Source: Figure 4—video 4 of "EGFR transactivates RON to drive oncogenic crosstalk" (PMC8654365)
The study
The authors use imaging, biochemistry and mutants to ask whether and how two receptor tyrosine kinases, EGFR and RON, communicate in human cells.

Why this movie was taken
It is an example from two-colour single particle tracking of RON on live A431 cells stably expressing HA-tagged RON, described as resting (no ligand). RON is labelled sparsely on the apical surface with a mixture of two quantum dots on monovalent anti-HA Fab fragments: QD605 shown green (Channel 2) and QD655 shown magenta (Channel 1). Both colours therefore report RON; overlap looks whitish. A thin coloured line, when present, is the track of the previous 10 localizations of that dot. Single panel, a cropped widefield view; axes in µm (about 3.3 µm across), clock at top left. Acquired at 20 frames/s (0.05 s per frame), near 34–36°C; the clip runs from 11.35 to 21.60 s. Brightness and contrast were enhanced. Unsure: the caption's cross-reference to a supplement does not match the current numbering, so identification rests on the file name.

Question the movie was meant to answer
How do individual RON receptors carrying different colours move relative to one another on the cell surface over time?

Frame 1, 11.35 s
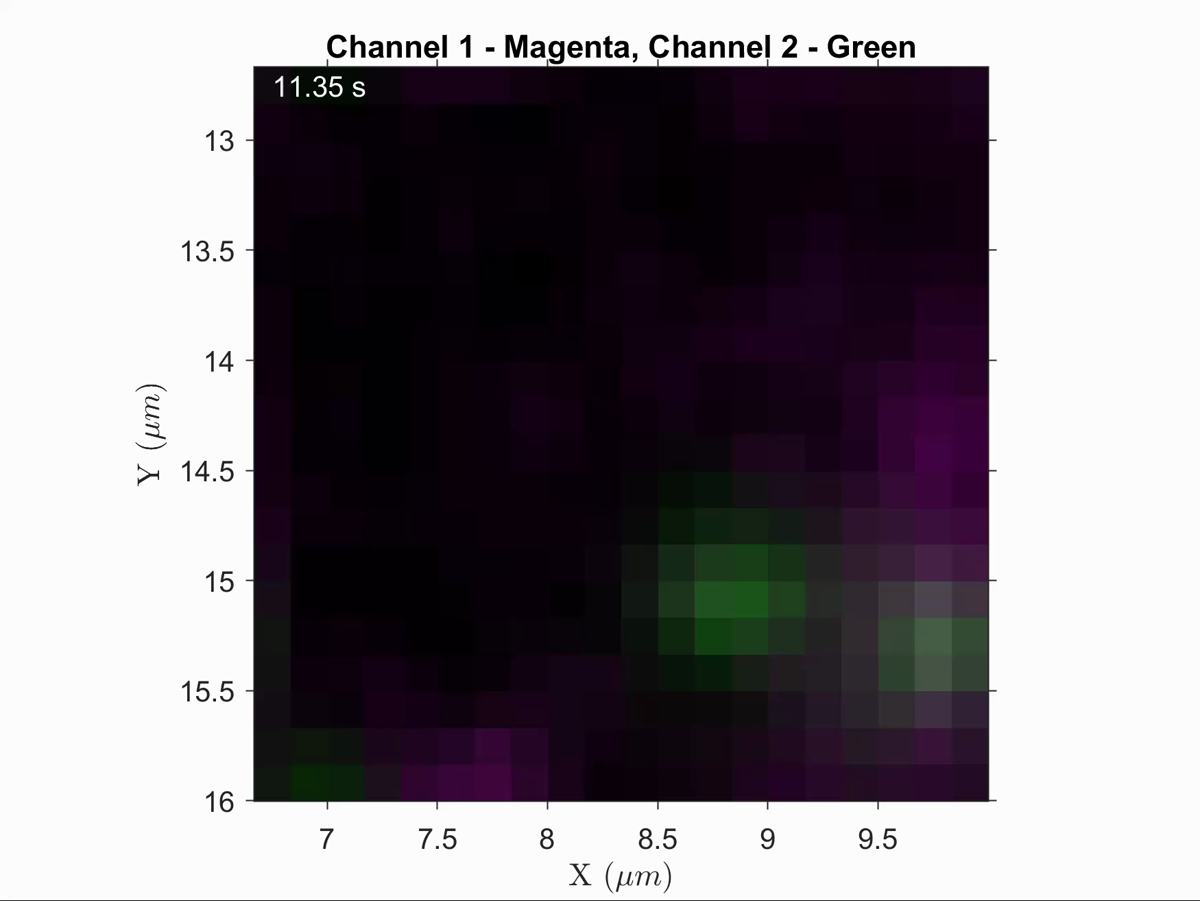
RON (MST1R) is a single-pass receptor tyrosine kinase of the MET family, free to diffuse in the plasma membrane until it is slowed by cortical actin, by membrane domains or by binding a partner. Its ligand is MSP; in receptors of this kind, bringing two kinase domains together allows them to phosphorylate each other. Full-length RON can also dimerize without ligand at high receptor density [PMC3405059], and A431 cells carry very abundant EGFR, a possible partner that is unlabelled here. Each monovalent Fab should bind one HA tag, so the dots should not crosslink receptors themselves. The experiment asks whether RON molecules carrying different dots pass independently or move together, as a dimer or a shared confinement zone would make them do.

At this moment, without added ligand, a few labelled receptors occupy this small patch of apical membrane. One QD605-RON stands alone, about 0.9 µm from a second QD605-RON at the patch edge. QD655 signal overlaps that second receptor, but as a diffuse band more than 1 µm long and not as a matching spot, so it probably comes from out-of-focus or unresolved dots and is not evidence of a pair. Fainter receptors of each colour lie at another edge. No tracks are drawn yet, so mobility and pairing remain undetermined; only sustained joint movement would argue for a complex.

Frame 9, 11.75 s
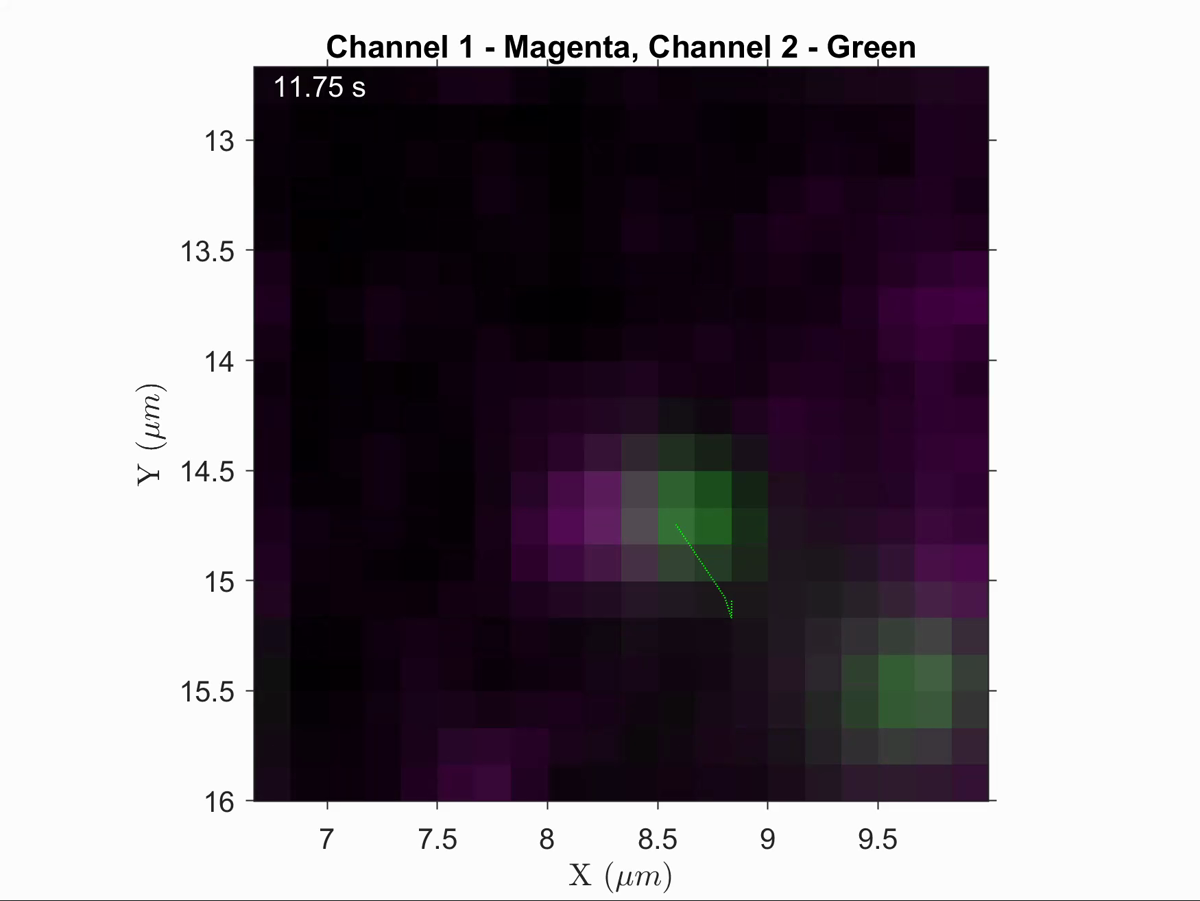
The central QD605-RON makes an abrupt move, then comes to lie near a differently labelled receptor. It stays nearly in place until 11.60 s, then shifts about 0.4 µm within 0.1 s, as its track now shows. This fits brief confinement followed by escape, perhaps over a cortical actin barrier, but random diffusion also produces occasional long steps and one jump cannot tell them apart.

At 11.75 s a QD655-RON appears about 0.35 µm from it, where no such signal was visible 0.05 s earlier. The QD655 dot probably blinked on, so its receptor may already have been close by; fast arrival is the alternative. Their signals overlap only at the margins, and the centres are far too distant for a dimer, so this is proximity at most.

The QD605-RON near the patch edge shifts only about 0.2 µm. The QD655 signal around it flickers as a diffuse band along the edge, so pairing cannot be judged there.

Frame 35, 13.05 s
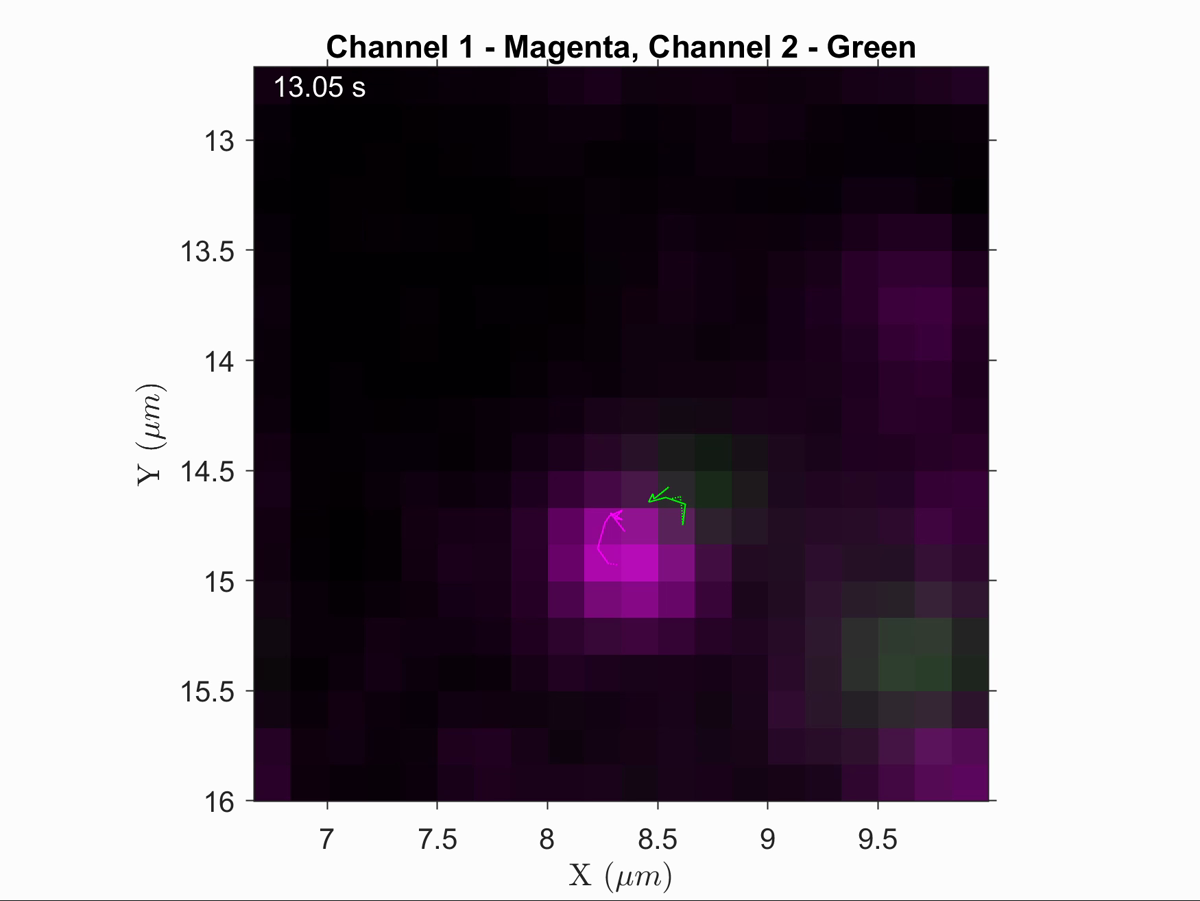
The two neighbouring RONs linger in the same small area of membrane for over a second, wandering separately rather than locking together. The QD655 signal fades around 12.1-12.4 s, while its track gains no points, then returns at almost the same place. This strengthens the view that the QD655 dot blinks and that its receptor stays put.

The QD605-RON meanwhile roams about 0.1-0.2 µm back and forth, far less than its earlier 0.4 µm jump. Both receptors are probably slowed by the same local barrier, such as cortical actin or a membrane domain, though chance remains possible over so short a time.

The two come within roughly 0.2 µm twice, first at 11.85-11.90 s and again at 12.75-12.80 s, and each approach opens again within 0.1-0.2 s. These are brief passes and not a held pair. By 12.95 s the QD655-RON has moved about 0.2 µm away and the QD605-RON has not visibly followed. QD605 then dims, probably by blinking, so by 13.05 s its position is less certain. So far, this is shared territory without clear joint movement.

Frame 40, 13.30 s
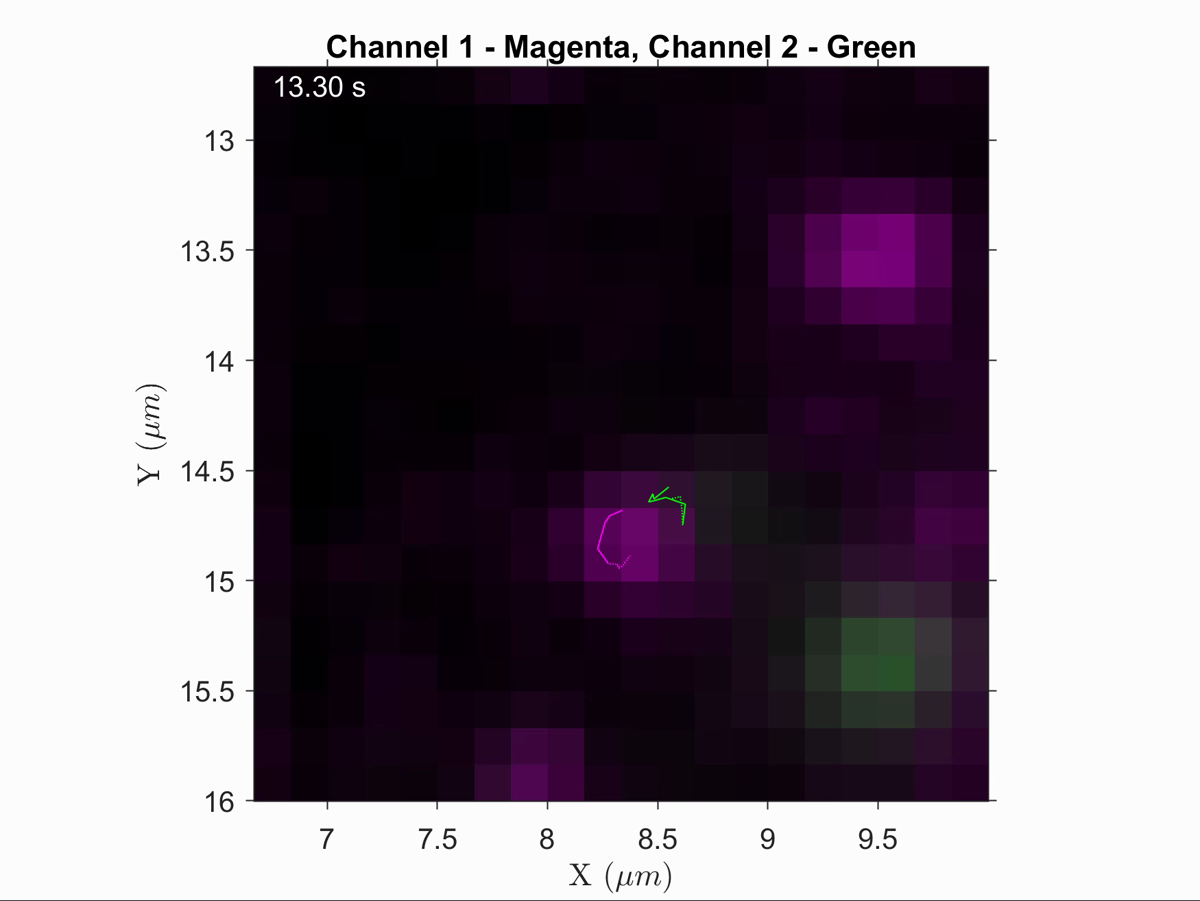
The central QD655-RON stays confined, and its QD605 neighbour is now mostly in the dark. The QD655-RON's track curls through only about 0.1 µm over 0.25 s, which supports local slowing by actin or a membrane domain. Its dimming at 13.30 s is probably another blink, since the signal fades in place.

The QD605 track gains no points, so its path says nothing about current motion. Its weak signal almost vanishes at 13.15-13.20 s, then returns faintly, roughly 0.4-0.5 µm from the QD655-RON. That receptor has probably stayed nearby and perhaps drifted outward, but it is too dim to place well, and nothing suggests a dimer.

Elsewhere, another QD655-RON brightens and shifts about 0.3 µm by 13.10 s, then lingers within about 0.1-0.2 µm. The QD605-RON near the patch edge drifts only about 0.1 µm inward, with no discrete QD655 dot beside it, so it shows no sign of a labelled partner. Receptors in this one patch differ in mobility from moment to moment.

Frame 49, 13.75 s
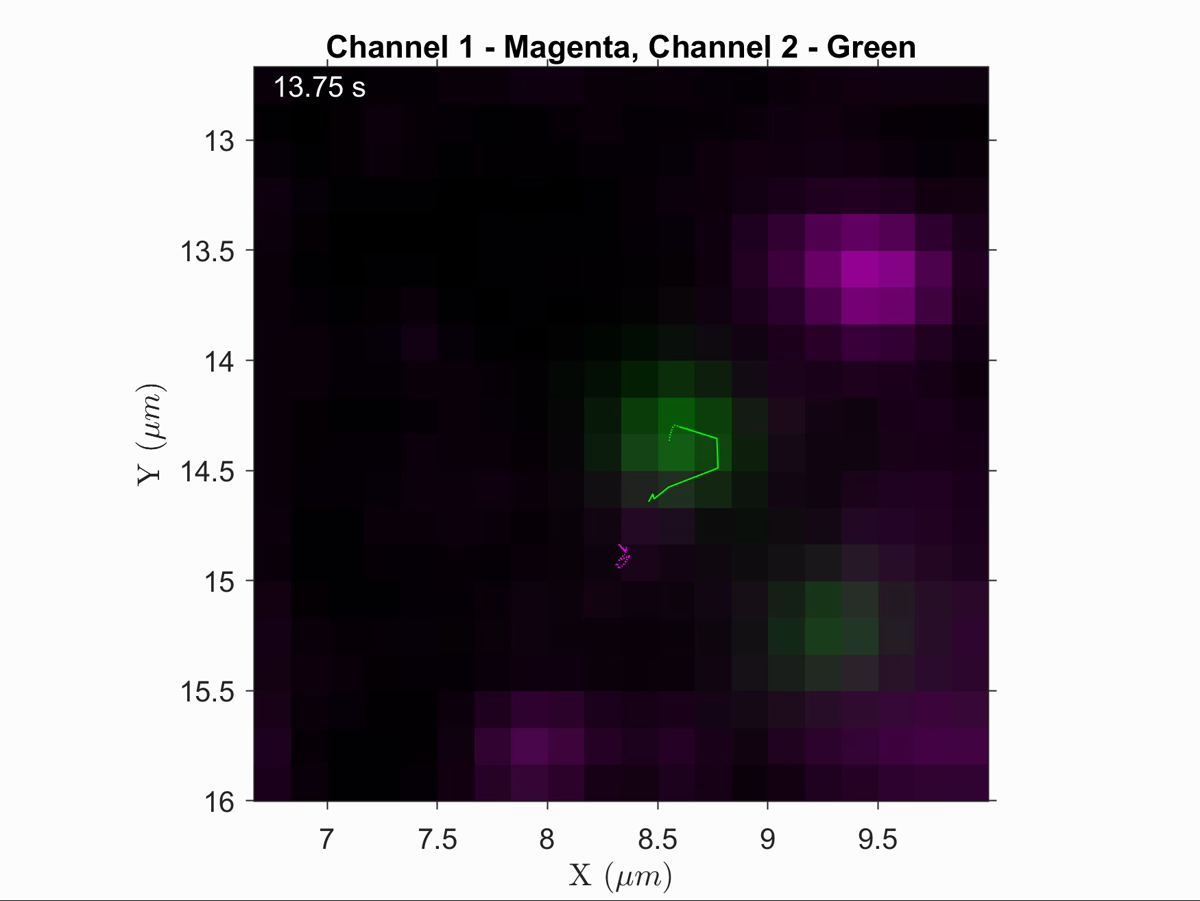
The two neighbouring RONs now move independently: the QD605-RON travels while the QD655-RON stays put. As the QD605 dot brightens from its dim state, its track resumes and its receptor moves about 0.3-0.4 µm by 13.55 s, whereas the QD655-RON jitters within about 0.1 µm. Their separation grows from roughly 0.4-0.5 to 0.6 µm. Both dots are bright at that moment, so blinking cannot explain the difference, and a stable dimer is unlikely over this interval.

This also weakens the earlier idea of one shared barrier. The QD655-RON may be held by its own actin contact or an unlabelled partner such as EGFR, though neither is visible. The QD605-RON then slows, staying within about 0.1 µm to 13.75 s, perhaps in a new confinement zone or by chance.

The QD655 signal collapses between 13.55 and 13.65 s without a visible departure, probably blinking again; internalization would be surprisingly abrupt. The edge QD605-RON drifts another 0.2-0.3 µm inward, still unpaired.

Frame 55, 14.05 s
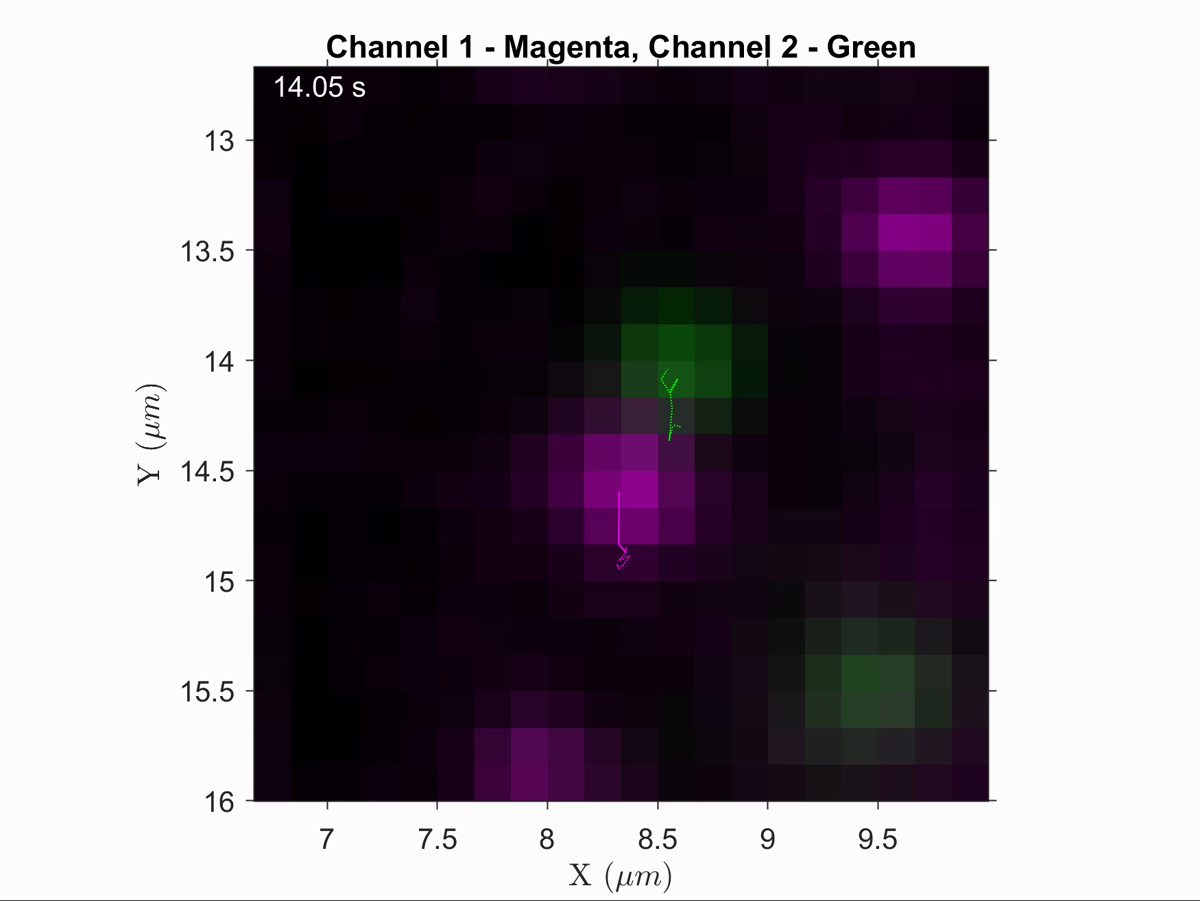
The central QD655-RON reappears at 14.05 s about 0.25-0.3 µm from its last tracked position, which favours blinking over internalization, although a different labelled receptor turning on there cannot be excluded. The straight track segment spans the dark gap, so it is not a measured jump. A brief faint signal near the new site at 13.90 s suggests that the receptor had already moved by then, so whatever had slowed it was probably transient.

The QD605-RON moves about 0.3 µm by 13.90 s, then lingers within roughly 0.1 µm, the same pattern of travel and pause as before. Both receptors have shifted the same way, leaving them about 0.5-0.6 µm apart. This is not evidence of coupling: the QD655-RON's path was mostly unseen, and the separation is far too large for a dimer. Nor is the whole membrane drifting, since the edge QD605-RON moves about 0.3 µm in nearly the opposite direction, reversing its inward course. Independent diffusion with short pauses remains the simplest reading.

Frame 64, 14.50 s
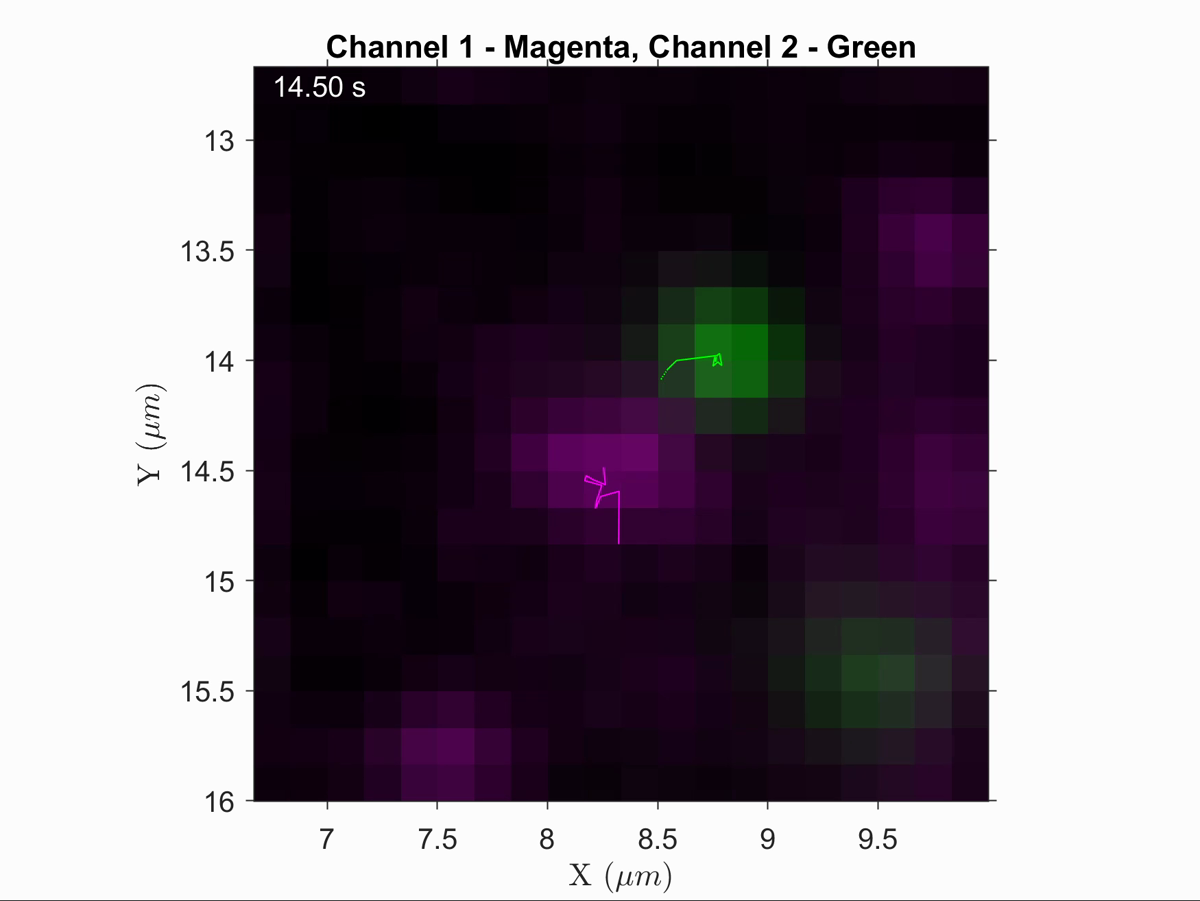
The two central RONs separate further, each moving on its own schedule. The QD605-RON steps about 0.25 µm away by 14.15 s, then barely moves, staying within about 0.05 µm to 14.50 s. The QD655-RON meanwhile keeps wandering over roughly 0.2 µm, even though its dot has dimmed. Their separation grows from about 0.6 to nearly 0.9 µm, then eases to about 0.7 µm as only the QD655-RON drifts back. This weakens the hint of parallel motion in the last interval.

The QD605-RON's pause is its tightest so far and begins with no labelled receptor beside it. A transient hold by cortical actin or by an unlabelled partner, RON or EGFR, is plausible, but the frames identify neither, and so short a pause could be chance.

Elsewhere, another QD655-RON travels about 0.4 µm along the patch edge, mostly by 14.20 s, while the edge QD605-RON shows little net movement. Mobility therefore differs from receptor to receptor, with no sign of a dimer.

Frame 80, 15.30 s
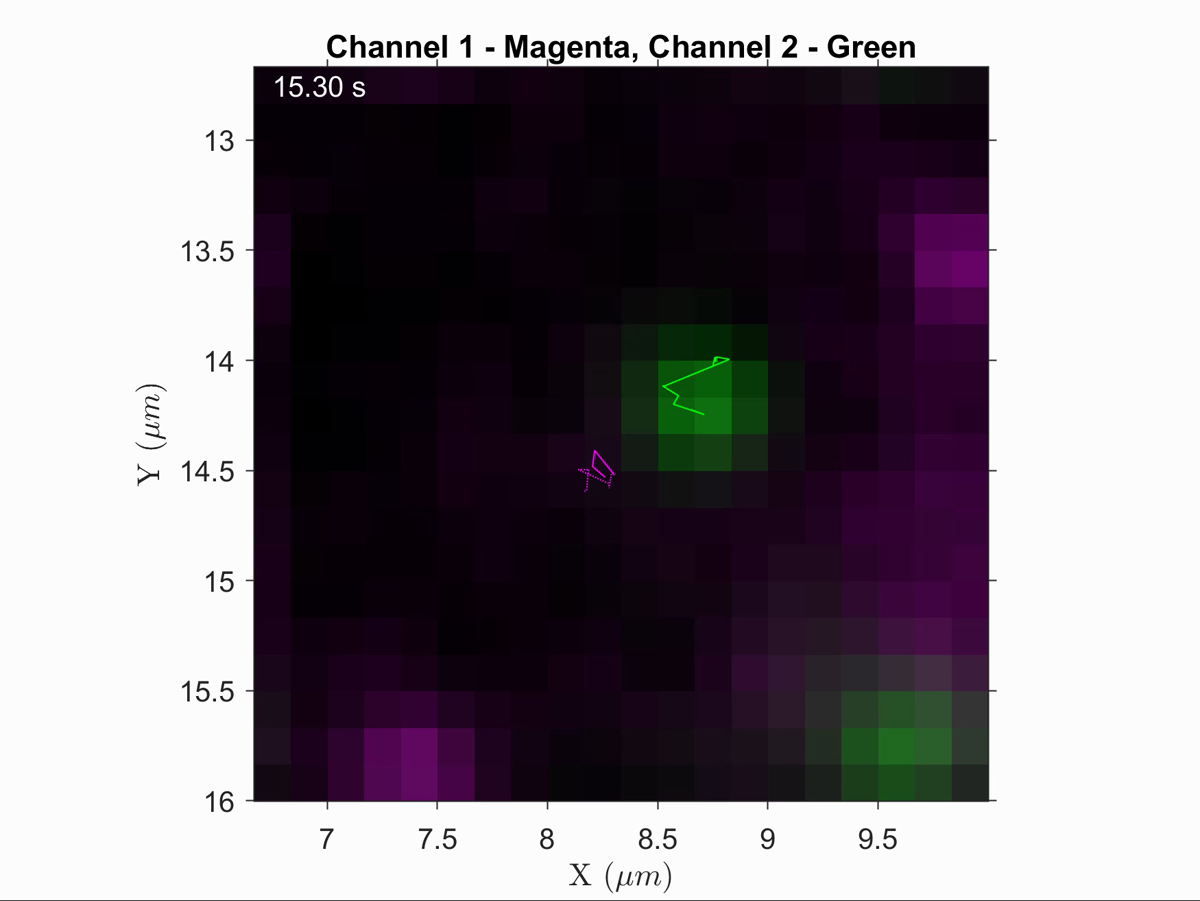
The central QD655-RON is held locally again, while the QD605-RON moves mostly unseen. Through 15.15 s the QD655-RON's track stays folded within about 0.15-0.2 µm, no wider than its recent wandering. A renewed hold by cortical actin or an unlabelled partner would explain this, though slow diffusion could too.

The QD605 signal is dark from 14.60 to 15.00 s and returns at 15.05 s about 0.3 µm away. Blinking is the likeliest cause, and the straight track segment bridges the gap without showing the route. The receptor's tight pause therefore ended during the dark period, so that hold was brief.

Its return narrows the separation from about 0.7 to 0.45 µm. The blurred signals overlap at their margins, but the two RONs neither merge nor move in step: the QD605-RON moves on by about 0.2 µm before the QD655 signal vanishes by 15.30 s, probably another blink. This is a close pass, not evidence of a dimer. The edge QD605-RON shifts about 0.3 µm outward, still without a clear partner.

